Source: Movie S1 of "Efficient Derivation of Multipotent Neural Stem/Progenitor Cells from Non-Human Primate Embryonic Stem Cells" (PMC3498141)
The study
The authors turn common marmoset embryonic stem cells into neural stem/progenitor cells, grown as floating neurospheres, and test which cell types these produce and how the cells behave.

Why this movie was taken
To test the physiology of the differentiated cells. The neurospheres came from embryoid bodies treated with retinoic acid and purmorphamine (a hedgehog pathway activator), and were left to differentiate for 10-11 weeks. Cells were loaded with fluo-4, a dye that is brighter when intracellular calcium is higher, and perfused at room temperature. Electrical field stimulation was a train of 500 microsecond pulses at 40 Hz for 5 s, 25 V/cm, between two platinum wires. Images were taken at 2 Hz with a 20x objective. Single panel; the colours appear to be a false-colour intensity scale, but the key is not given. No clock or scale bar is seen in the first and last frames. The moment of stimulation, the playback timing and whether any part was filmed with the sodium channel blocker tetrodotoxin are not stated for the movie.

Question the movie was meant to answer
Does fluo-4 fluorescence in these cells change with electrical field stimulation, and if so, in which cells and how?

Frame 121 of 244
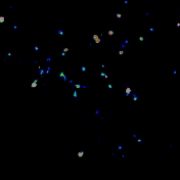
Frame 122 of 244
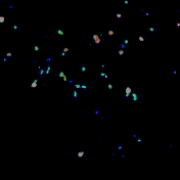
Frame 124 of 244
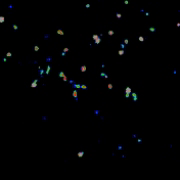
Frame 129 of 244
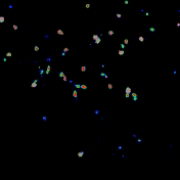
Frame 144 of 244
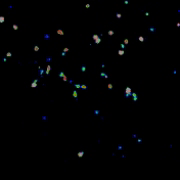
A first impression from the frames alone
The train appears to move several cells to a higher calcium level that lasts to the end of the movie. Frames: the lowest cell of the upper-right trio brightens and enlarges with the shared rise at frames 121-124. It barely falls afterwards, although the two cells above it clear. The upper-centre pair slips back from its peak but settles above its pre-train level, most clearly in the lower cell. The top-edge cell also ends brighter than at frame 119. The summary named only the far-left and round central cells as unrecovered, so this set is larger and includes cells that were already bright. Knowledge: most evoked calcium is normally cleared within seconds to tens of seconds. Inference: lasting entry, store-operated entry, continued firing, slow mitochondrial release or mild field injury could hold a new set point about 55 s after the train (if playback is 2 Hz). These cells also drifted slightly upward before the train, so drift explains part of the offset, and the unkeyed scale prevents measuring how much.

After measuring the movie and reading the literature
One cell's calcium stays high after stimulation
After a 5-second electrical train, one of 28 responding spots in a culture of marmoset neural cells stayed bright to the end of the movie while most others dimmed, and the paper's own figure shows that cell still raised afterwards and low again in panels that are probably later.

Did one electrical train leave several cells at a lasting higher calcium level? What would settle the cause, namely raw camera data, a repeat train, an unstimulated dish, blockers and a dead-cell dye, is not available. What follows concerns what is seen.

One cell holds up: 1 of the 4 named and 1 of 28 responding spots. The lowest cell of the upper-right trio is flat for 119 frames, doubles in display luminance at the shared onset and keeps about 88% of that rise to the end. Its trio neighbours lose half of theirs by about frames 152-177. Its core is pinned at the top of the colour scale, so I tested the rim, where pixels were dark beforehand. By one rule applied to all responders it keeps 100%, the highest of 22 measurable; three other responders with near-grey cores keep 7-12%. A looser rim set gives 86%. Clamping therefore exaggerates the flatness but does not create it.

The other three named cells are weaker. The lower cell of the upper pair loses about 95% of its step in luminance, though it ends slightly redder. The upper one was already rising and ends within the error of that drift. The top-edge cell keeps about two thirds of its raw step, but it too was rising, and the excess over drift is no larger than the error of the same extrapolation in cells without a response. Counted raw, 6 of 28 spots keep more than half; after drift removal 2 do, one of them a weak spot that simply keeps brightening. Two more keep 51-69% at the rim while their cores fall. Slow tails are thus graded, with this cell at the extreme.

Figure 6A gives the colour key and appears to show the same field. The trio cell is green before, grey at stimulation, red after, and green in all tetrodotoxin panels. If those are later, as Figure 6B suggests, the cell resets within minutes, which argues against a permanent set point or lasting injury. The strict rim measure shows no fall within the movie, so this rests on the figure and on luminance. Figure 6B shows slow tails; the passages read do not discuss recovery.

Plateaus on the falling limb of evoked calcium are known in sensory neurons and attributed to mitochondrial buffering. Here that mechanism is untested, as are continued firing, store-operated entry and weak extrusion, and the cell's identity is unknown.

Conclusion: one real, slowly recovering cell, exaggerated by saturation and already visible but undiscussed in the source figure. The claim for several cells is not upheld. Interest is low.

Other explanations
1) Display saturation alone: the core is clamped, but the rim test fails to remove the effect, other clamped cells recover at the rim, and Figure 6A 'After' is still red. Adds to the flatness; sole cause 0.05.
2) Baseline drift: trio cell 0.02 (flat for 119 frames). Likely main cause for pair upper and top-edge cells.
3) Field injury or electroporation with a lasting leak: a sudden sustained step fits. Return to green in +TTX panels argues against lasting injury if they are later; not tested with a dye. 0.10.
4) Lasting new set point: not excluded within the movie (strict rim 64 to 64); opposed by Figure 6A, panel order inferred. 0.06.
5) Focus, movement or compression artefact: centroid shift under 0.25 px, most non-responders show no step, nothing happens at the jumps near frames 80, 160, 240. 0.02.

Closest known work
Nearest opened: PMC3481352 (passages), sensory neurons: a shoulder or plateau on the falling limb of an evoked calcium transient represents mitochondrial buffering; its amplitude and plateau criteria together excluded 25% of neurons. Same: evoked rise with delayed clearing in a subset. Differs: dissociated sensory neurons, depolarised with potassium, raw ratio data. Left as new: only one marmoset stem-cell-derived example.
PMC3498141 (opened): source, pictures the same raised cell without comment.
PMC4021617 (opened, passages): marmoset induced neurons, same protocol, reversible TTX block; no unrecovered cell in passages read.
PMC10604554 (opened, passages): calcium held high during trains but recovering at once after; differs.
PMC10673841 (opened, passages): about 42 s plateaus evoked mechanically, independent of action potentials.
PMC10174245, PMC3342170 (opened, passages): no matching post-train plateau found there.

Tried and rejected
Colour map to numbers: unreliable, since down-sampled cells mix colours and the movie saturates earlier than the figure; used only as a hint. Fixed-threshold area: unreliable in dim cells. Linear drift extrapolation: poor for accelerating cells (x75,y94 overshoots) and wrong by up to -189 to +289 in non-responders, so used only as a rough guard. Rim brightness is also not strictly monotone in dye signal. Slow riser x70,y81 not treated as a plateau. The movie could not be matched to one train in Figure 6B.

